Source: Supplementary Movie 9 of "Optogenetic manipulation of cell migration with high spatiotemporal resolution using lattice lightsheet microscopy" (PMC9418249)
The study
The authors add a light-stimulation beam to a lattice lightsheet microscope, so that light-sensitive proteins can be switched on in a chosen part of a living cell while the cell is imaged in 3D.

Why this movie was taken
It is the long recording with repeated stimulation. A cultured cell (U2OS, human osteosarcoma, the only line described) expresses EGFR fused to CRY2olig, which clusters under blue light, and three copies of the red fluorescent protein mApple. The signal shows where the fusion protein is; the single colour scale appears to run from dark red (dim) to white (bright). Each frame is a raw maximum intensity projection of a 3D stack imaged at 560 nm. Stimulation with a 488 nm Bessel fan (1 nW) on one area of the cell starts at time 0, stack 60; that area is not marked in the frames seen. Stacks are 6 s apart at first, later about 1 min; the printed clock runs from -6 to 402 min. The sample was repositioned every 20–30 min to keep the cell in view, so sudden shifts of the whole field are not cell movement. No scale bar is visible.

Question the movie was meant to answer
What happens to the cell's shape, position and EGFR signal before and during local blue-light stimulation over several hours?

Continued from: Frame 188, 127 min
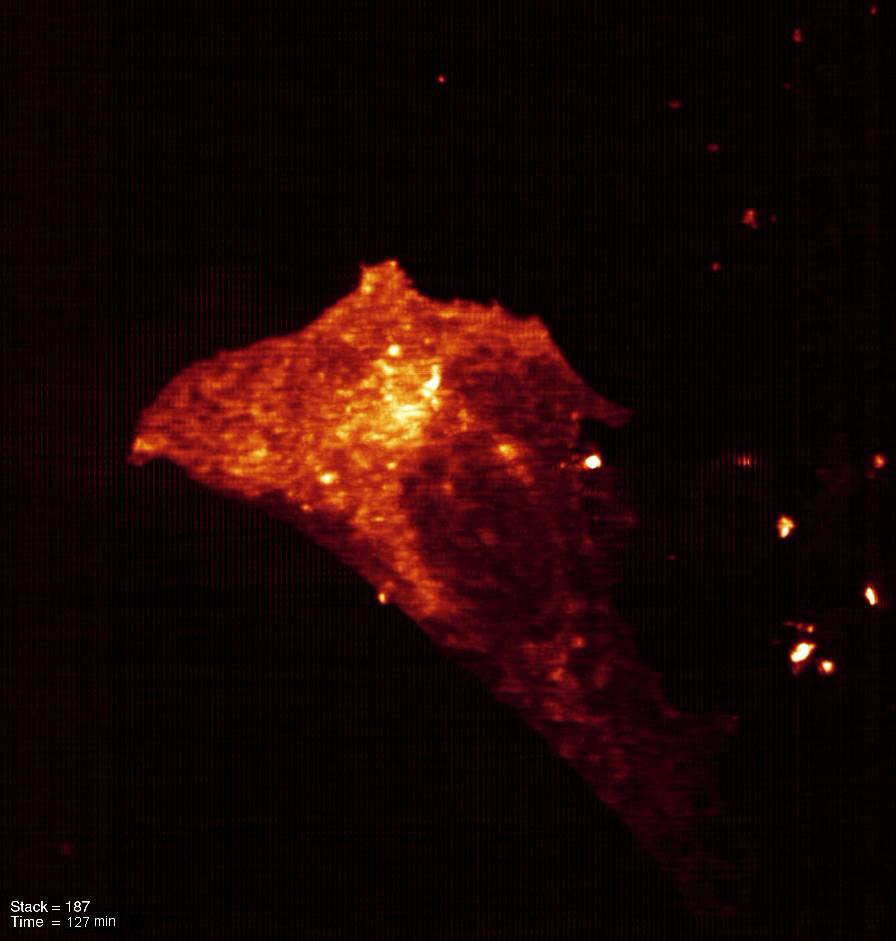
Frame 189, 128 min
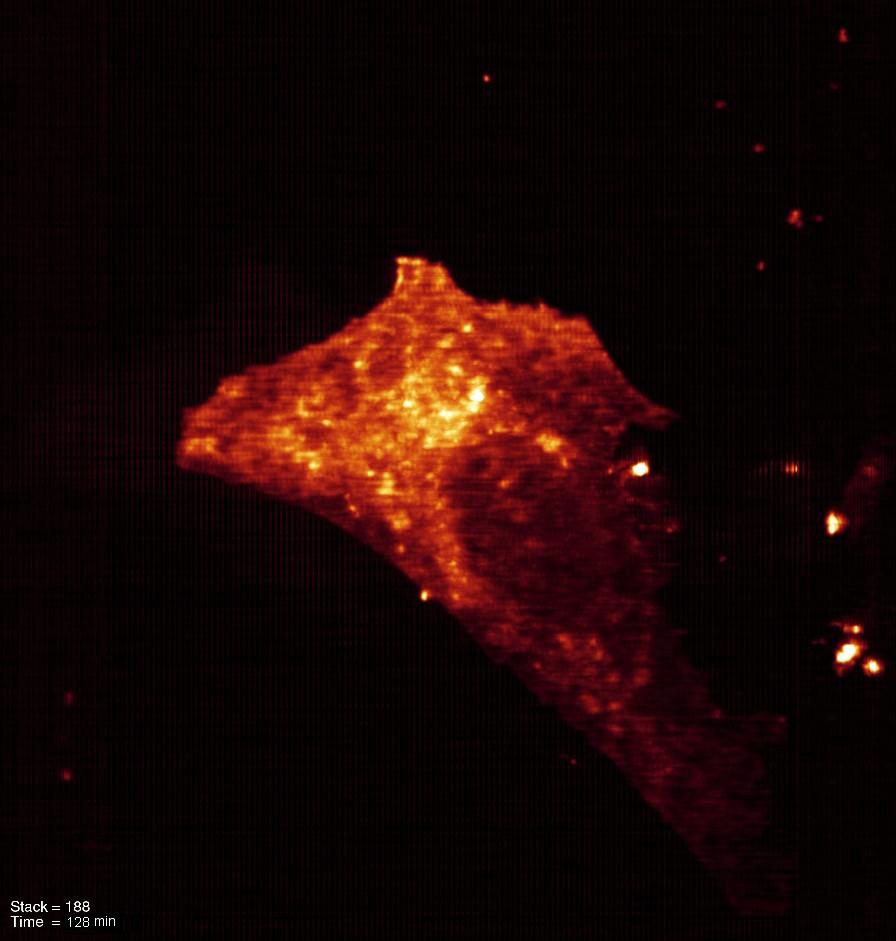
The cell keeps its stretched, anchored shape and works mainly on its two competing front corners. Against the substrate specks, the nucleus, the retracting lobe's tip and the tail's outer corner stay almost in place, so the apparent jump of the whole cell is repositioning.

The side protrusion trades its rounded, hooked tip for a blunter, squarer end: its margin facing the old front draws in slightly while the hook fills out. The old front's nub becomes squarer, reaches a little farther and gains a thin EGFR-rich rim. This fits lamellipodial turnover between adhesions, with the rim probably a folded or ruffled edge. Neither corner has clearly won.

More small EGFR-rich puncta are visible across the front, while the curved body beside the nucleus is now compact. Endosome movement, or a tubule retracting or tilting, would fit; slightly different focus could also reveal more puncta, so new light-driven clustering is not established.

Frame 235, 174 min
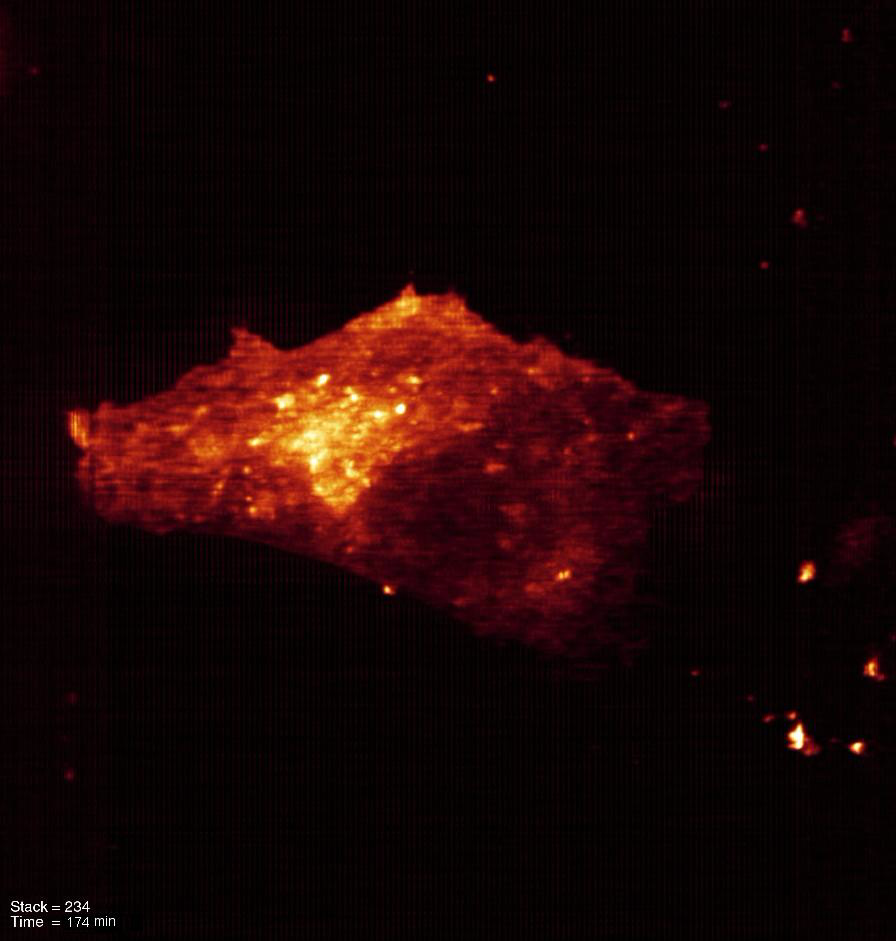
The cell resolves its competition: the unlit side protrusion becomes the leading edge, and the rear finally lets go. Against stationary substrate specks this protrusion advances and broadens until about 167 min, when its tip meets the edge of the imaged volume; the straight bright rim there by 174 min is that boundary, not a ruffle. The old front recedes slightly to short spikes although the companion movie keeps the beam across it near 154 min, so stimulation here sustains a receptor-rich margin without winning the direction.

The long tail thins and shortens only slowly until 152 min, then snaps in within one stack. Its end becomes blunt, folded and relatively bright, as compacted membrane would, and a thin strand and specks trail back for a few minutes. Nearby debris does not change, so this is a real release. Adhesion failure under actomyosin tension would explain it, freeing membrane for the front. Retraction then continues gradually.

The nucleus shifts toward the new front, while the previously retracting lobe spreads into a broad edge, so shape change is not confined to the front.

The EGFR-rich hub consolidates by 151 min and moves ahead of the nucleus, reviving my suggestion that Golgi or recycling endosomes reorient toward the side protrusion. An axis set by rear release and internal polarity, rather than by the beam, would fit.

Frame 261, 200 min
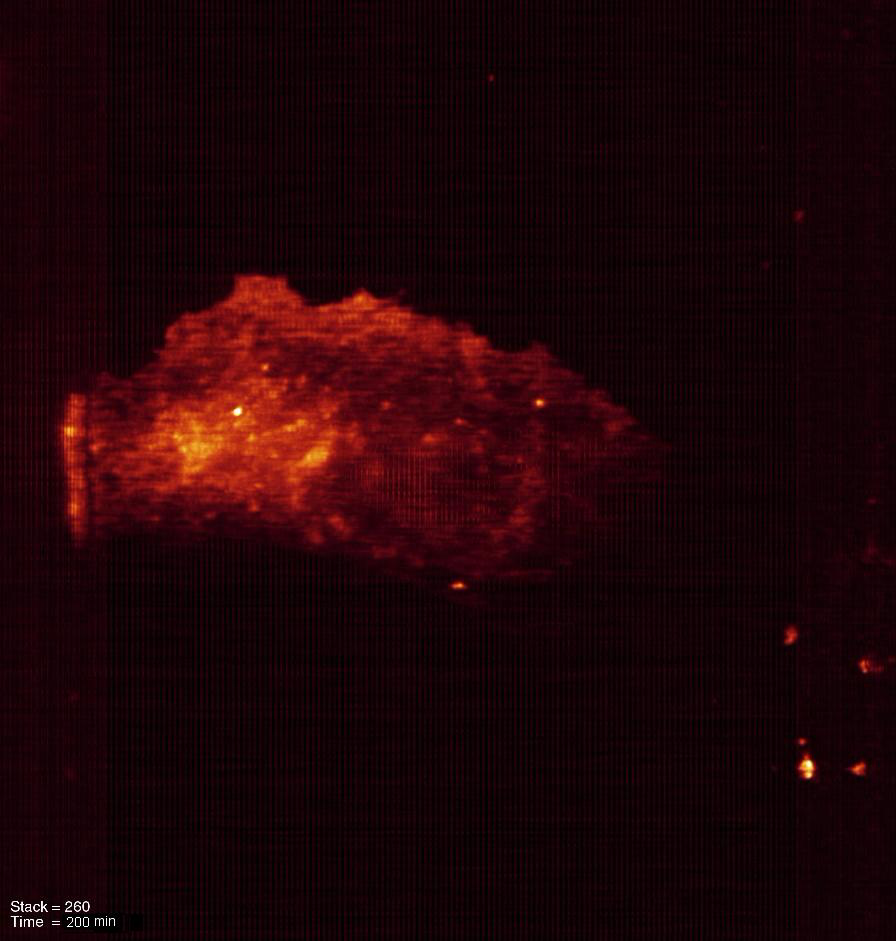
The cell keeps pulling its rear in and shifting its contents forward, but its leading tip is out of view. The straight, bright band at that end stays at one position and only lengthens, so it is the edge of the imaged volume cutting across an advancing, widening front.

The tail shortens gradually and the lobe behind the nucleus tapers to a point, fitting actomyosin contraction and adhesion release, although the dim rear margin is uncertain. The nucleus inches forward. Along the margin with the old spikes, the corner nearer the front broadens by about 187 min, then pushes out mainly after 196 min as its neighbour blunts. By about 200 min the companion movie shows the beam shifted along this margin, covering that corner and not the leading tip, so its renewed growth could be light-driven; the exact time of the shift is not shown. Lateral lamellipodia therefore remain active, so polarity is not absolute.

The EGFR-rich hub spreads forward and is less compact by 200 min, consistent with endosomes or Golgi extending toward the front. Its abrupt dimming at 176 min comes with a raised background and dimmer substrate specks, so receptor loss or declustering cannot be inferred.

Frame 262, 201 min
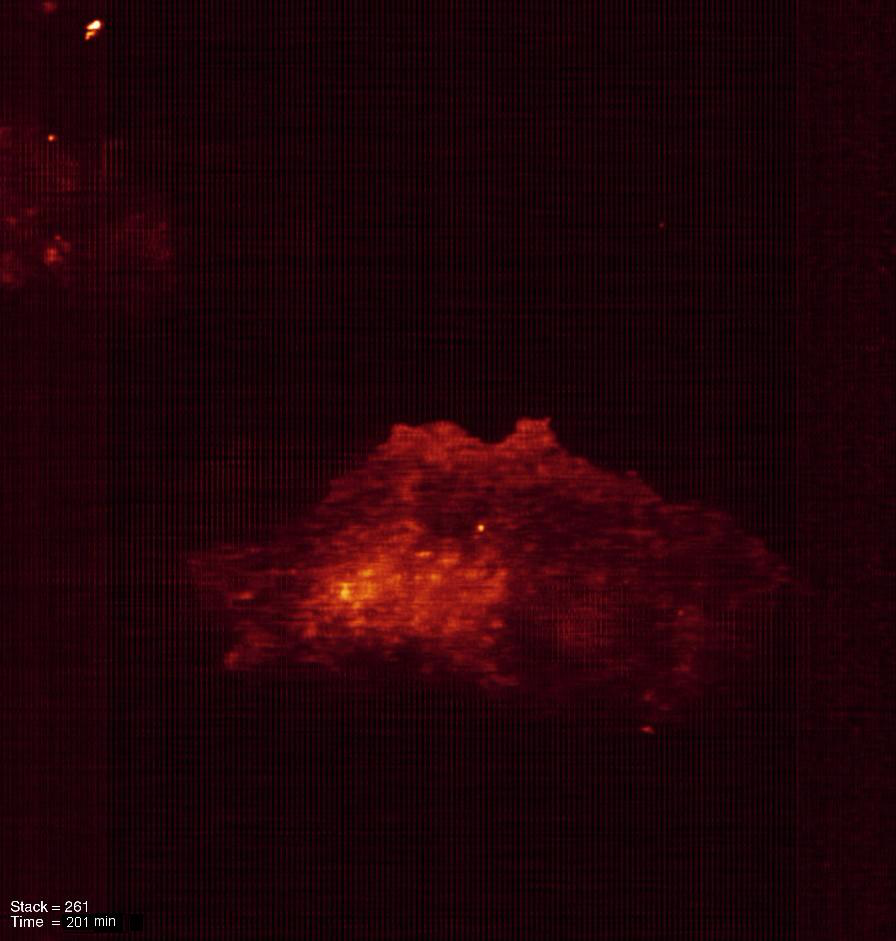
The cell's true front comes back into view: repositioning moves cell and substrate speck together, and the bright straight band disappears, confirming that it was an imaging boundary. Beyond it the cell ends in a short, thin, forked lamella with two points and a concave margin between them. Adhesions at the points with contractile tension between them would give this shape. Most of this front was probably already there out of view, so it is not a minute's growth.

Along the lateral margin, the blunted corner nearer the nucleus pushes out again and squares off, while the other corner holds, so side protrusion continues. The nucleus barely moves, and the rear tip may now be cut off.

EGFR fusion protein stays in the hub ahead of the nucleus and is dim at the leading edge, so this front is not visibly receptor-rich. Bright puncta have rearranged, probably endosomes moving, though focus may contribute. A faint patch with puncta beyond the front is probably another cell, not yet touching.

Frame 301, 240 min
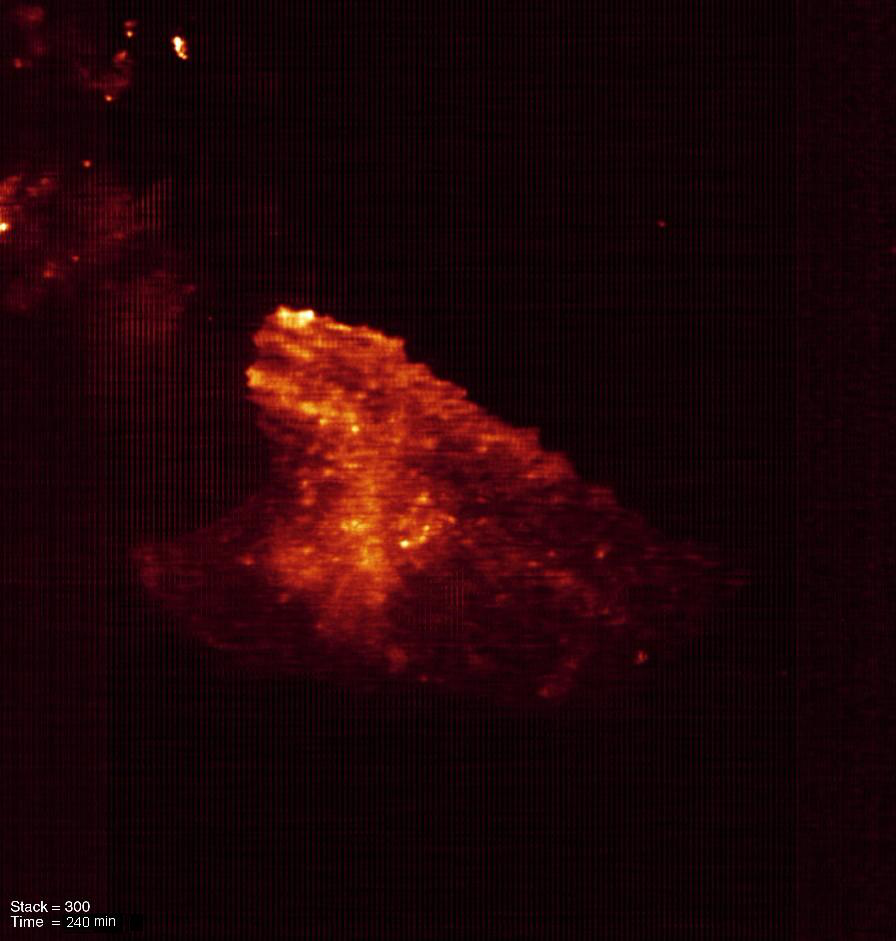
The cell re-polarises: the lateral margin that carried the old front's spikes becomes the main protrusion, so the forked lamella at 201 min was not a lasting front. The corner nearer that lamella advances until 214 min as the notch beside it fills, slows, then surges after 227 min into an angular lobe that broadens by 240 min. The other corner recedes, leaving a long oblique edge. Branched-actin growth there with contraction alongside would fit. The forked lamella becomes a thin, rounded lobe that stops advancing after about 227 min, while the rear draws in and the nucleus probably shifts forward.

The companion movie places the beam across this margin near 216 min and across the new lobe near 240 min, with the forked lamella outside it. The stimulated edge thus takes over while the unlit one stalls, which supports light-driven steering here, although one cell could also have turned by chance.

The EGFR-rich hub elongates from the nuclear side toward the new lobe, probably endosomes or Golgi extending along the new axis. Receptor-rich streaks form in the lobe by 234 min, and its tip is brightest at 240 min. Local receptor capture or folded membrane could explain this; the neighbouring cell brightens too, so the overall gain is partly optical. The lobe nears that neighbour without visible contact.

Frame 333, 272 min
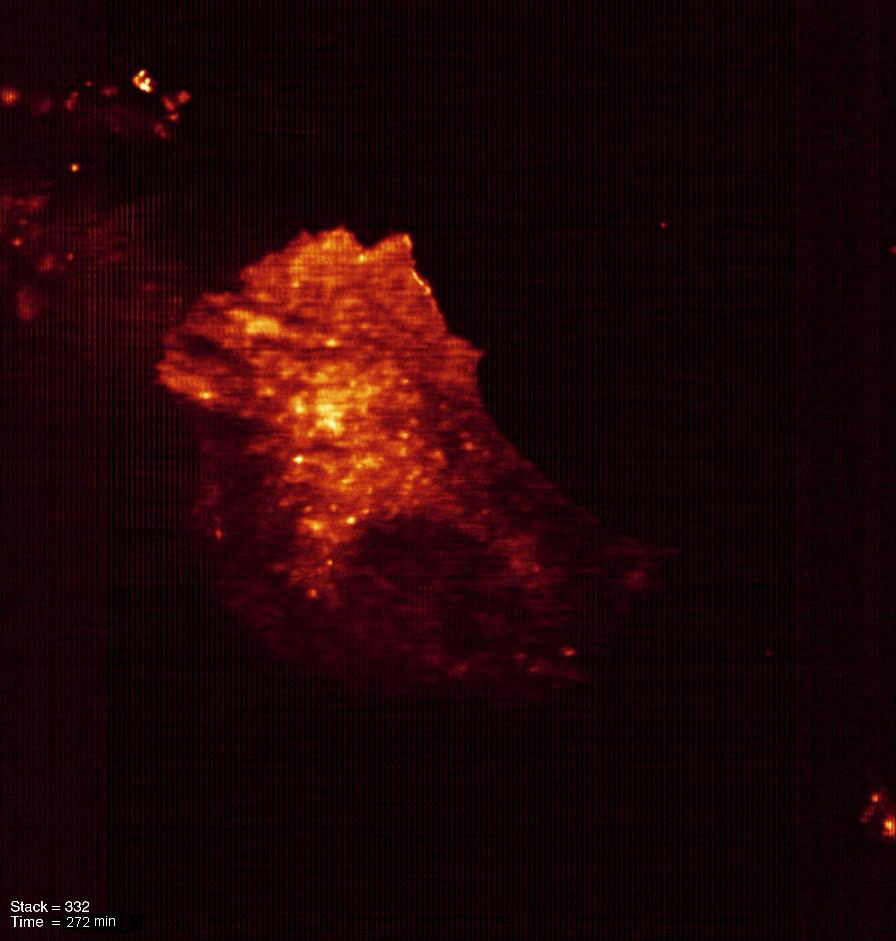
The cell commits to its new axis, spreading the angular lobe into a broad, scalloped fan while competing edges withdraw. A substrate speck stays put, so this is real movement. The fan first widens on the flank facing the rear by 251 min, its opposite corner steps outward between 256 and 261 min, and its leading edge then advances faster. Branched-actin growth between adhesions probably drives this. The rear corner pulls in mainly after 251 min and the former front lobe after 261 min, while the oblique side becomes concave. Contractile tension and membrane redistribution could couple these changes. The nucleus shifts little, so the front outruns the body.

The lobe's bright tip fades by 256 min while protrusion continues, so that spot was probably a transient ruffle. The fan as a whole stays receptor-rich: the companion movie shows the beam across it during this interval, and the margin there is nearly three times as bright as the unlit margins. Continued capture in the beam would fit, as would thicker membrane. The hub concentrates at the fan's base by 272 min, consistent with Golgi or endosomes moving forward. The fan nears the neighbour, but contact is not clear. Growth of the lit edge while unlit edges withdraw is what light-driven steering predicts, without excluding a self-sustaining front.

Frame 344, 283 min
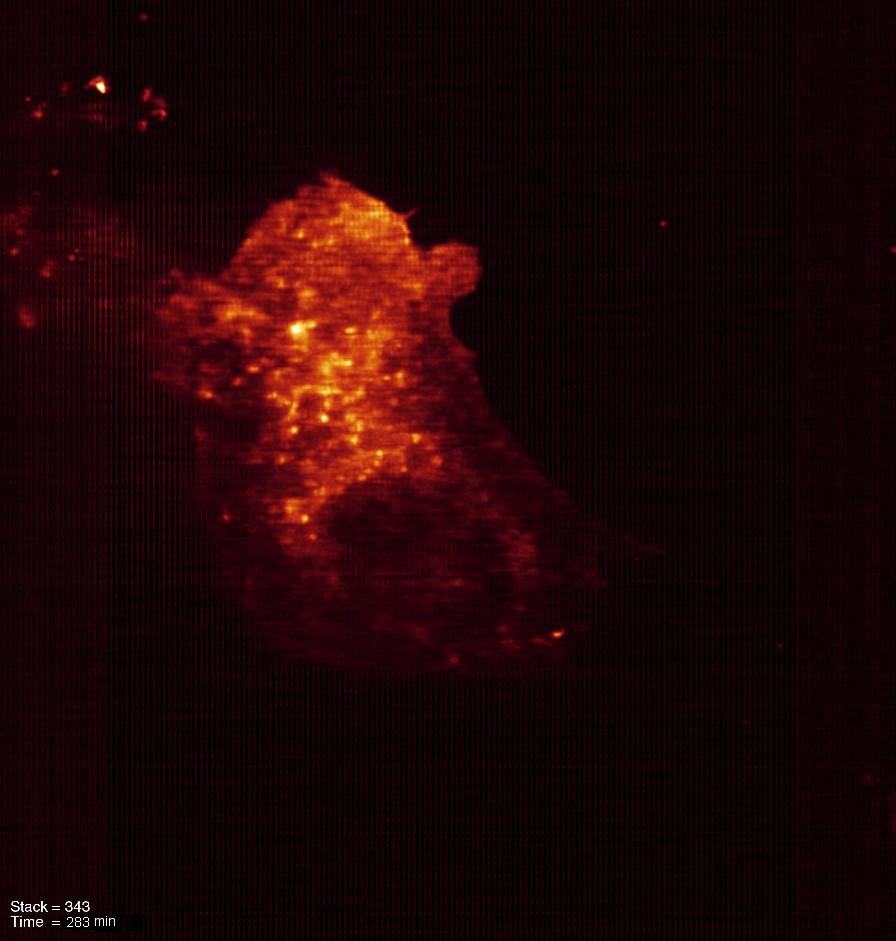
The cell drives its fan forward and then shifts its outgrowth sideways, while the nucleus and rear begin to follow. Against a stationary substrate speck, the leading tip gains most of its ground by about 278 min. A bright rim on its flank at 276 min gives way to a notch by 278 min, so it was probably a ruffle folding back. The next stretch of that flank, away from the neighbour, then pushes out as a corner by 281 min and a rounded lobe by 283 min, fitting local branched-actin growth. The fan's corner facing the neighbour stops advancing and becomes dim and patchy, perhaps thinning.

The nucleus moves slightly forward, and the rear corner shrinks to a thread, probably a retraction fibre. Traction and rear contraction could now be pulling the body along.

The EGFR-rich hub loosens into many puncta between nucleus and fan. Dispersing endosomes fit this, although sharper focus could exaggerate their number; renewed receptor clustering is not established.

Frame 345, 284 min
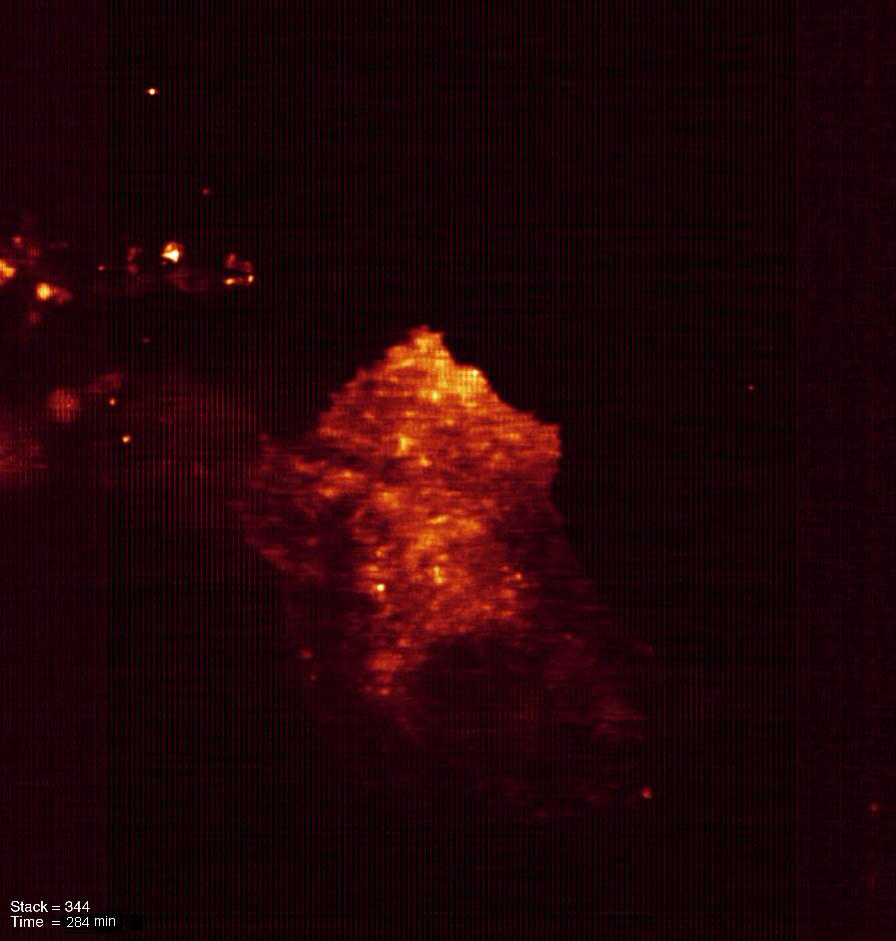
The cell consolidates its new flank outgrowth into the front instead of taking a step: substrate specks, nucleus and a bright spot at the rear shift almost together, so the large displacement is repositioning. Within this minute, the notch between the leading tip and the rounded side lobe fills, and its small spike disappears. The hollow behind the lobe also fills partly, while the lobe's outermost edge gains nothing. Branched-actin lamellipodia spreading between points that are already attached would fit this pattern and speed. The rounded tip becomes more pointed and advances slightly.

EGFR fusion protein is now relatively brighter along the notch-facing side of the tip. A newly folded or thickened membrane could explain this as well as local receptor capture. The brightest punctum in the hub is no longer recognisable, whereas at least one nearer the nucleus roughly keeps its place, so endosomes may be rearranging. General softening and rear dimming probably reflect changed focus or illumination, so neither receptor dispersal nor loss of the rear thread is established.

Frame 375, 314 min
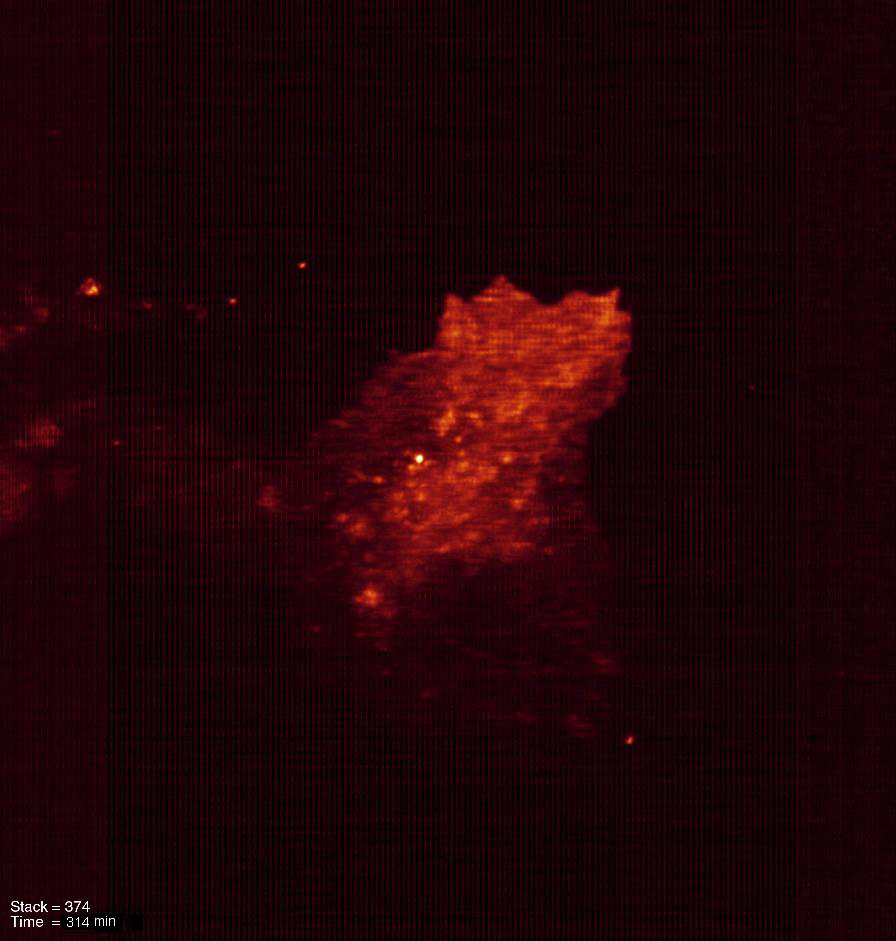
The cell turns its front away from the neighbour, and its body follows. With the field steady, the leading tip gains ground until about 299 min, then stalls, while the side lobe keeps advancing and nearly draws level by 314 min. The notch between them reopens by 294 min, so their merging at 284 min was temporary; it then partly fills into a broad, scalloped front. Branched-actin growth between adhesion points fits. The flank behind the side lobe becomes concave, suggesting tension, while the nucleus moves forward and the rear follows mainly after 299 min.

The neighbour-facing flank briefly reaches out, then withdraws, leaving a faint patch that may be cell residue or part of the neighbour. Near 299 min the companion movie shows the beam spanning the leading tip and the side lobe but not this flank, so local stimulation could favour the turn; contact repulsion could do the same.

EGFR-rich puncta line up along that side by 294–299 min, probably as endosomes on microtubules, then become fewer. The hub stretches along the new axis. The front's signal evens out, arguing against a fixed receptor cluster, although the lit margin is still about three times as bright as the unlit margins; overall dimming may be optical.

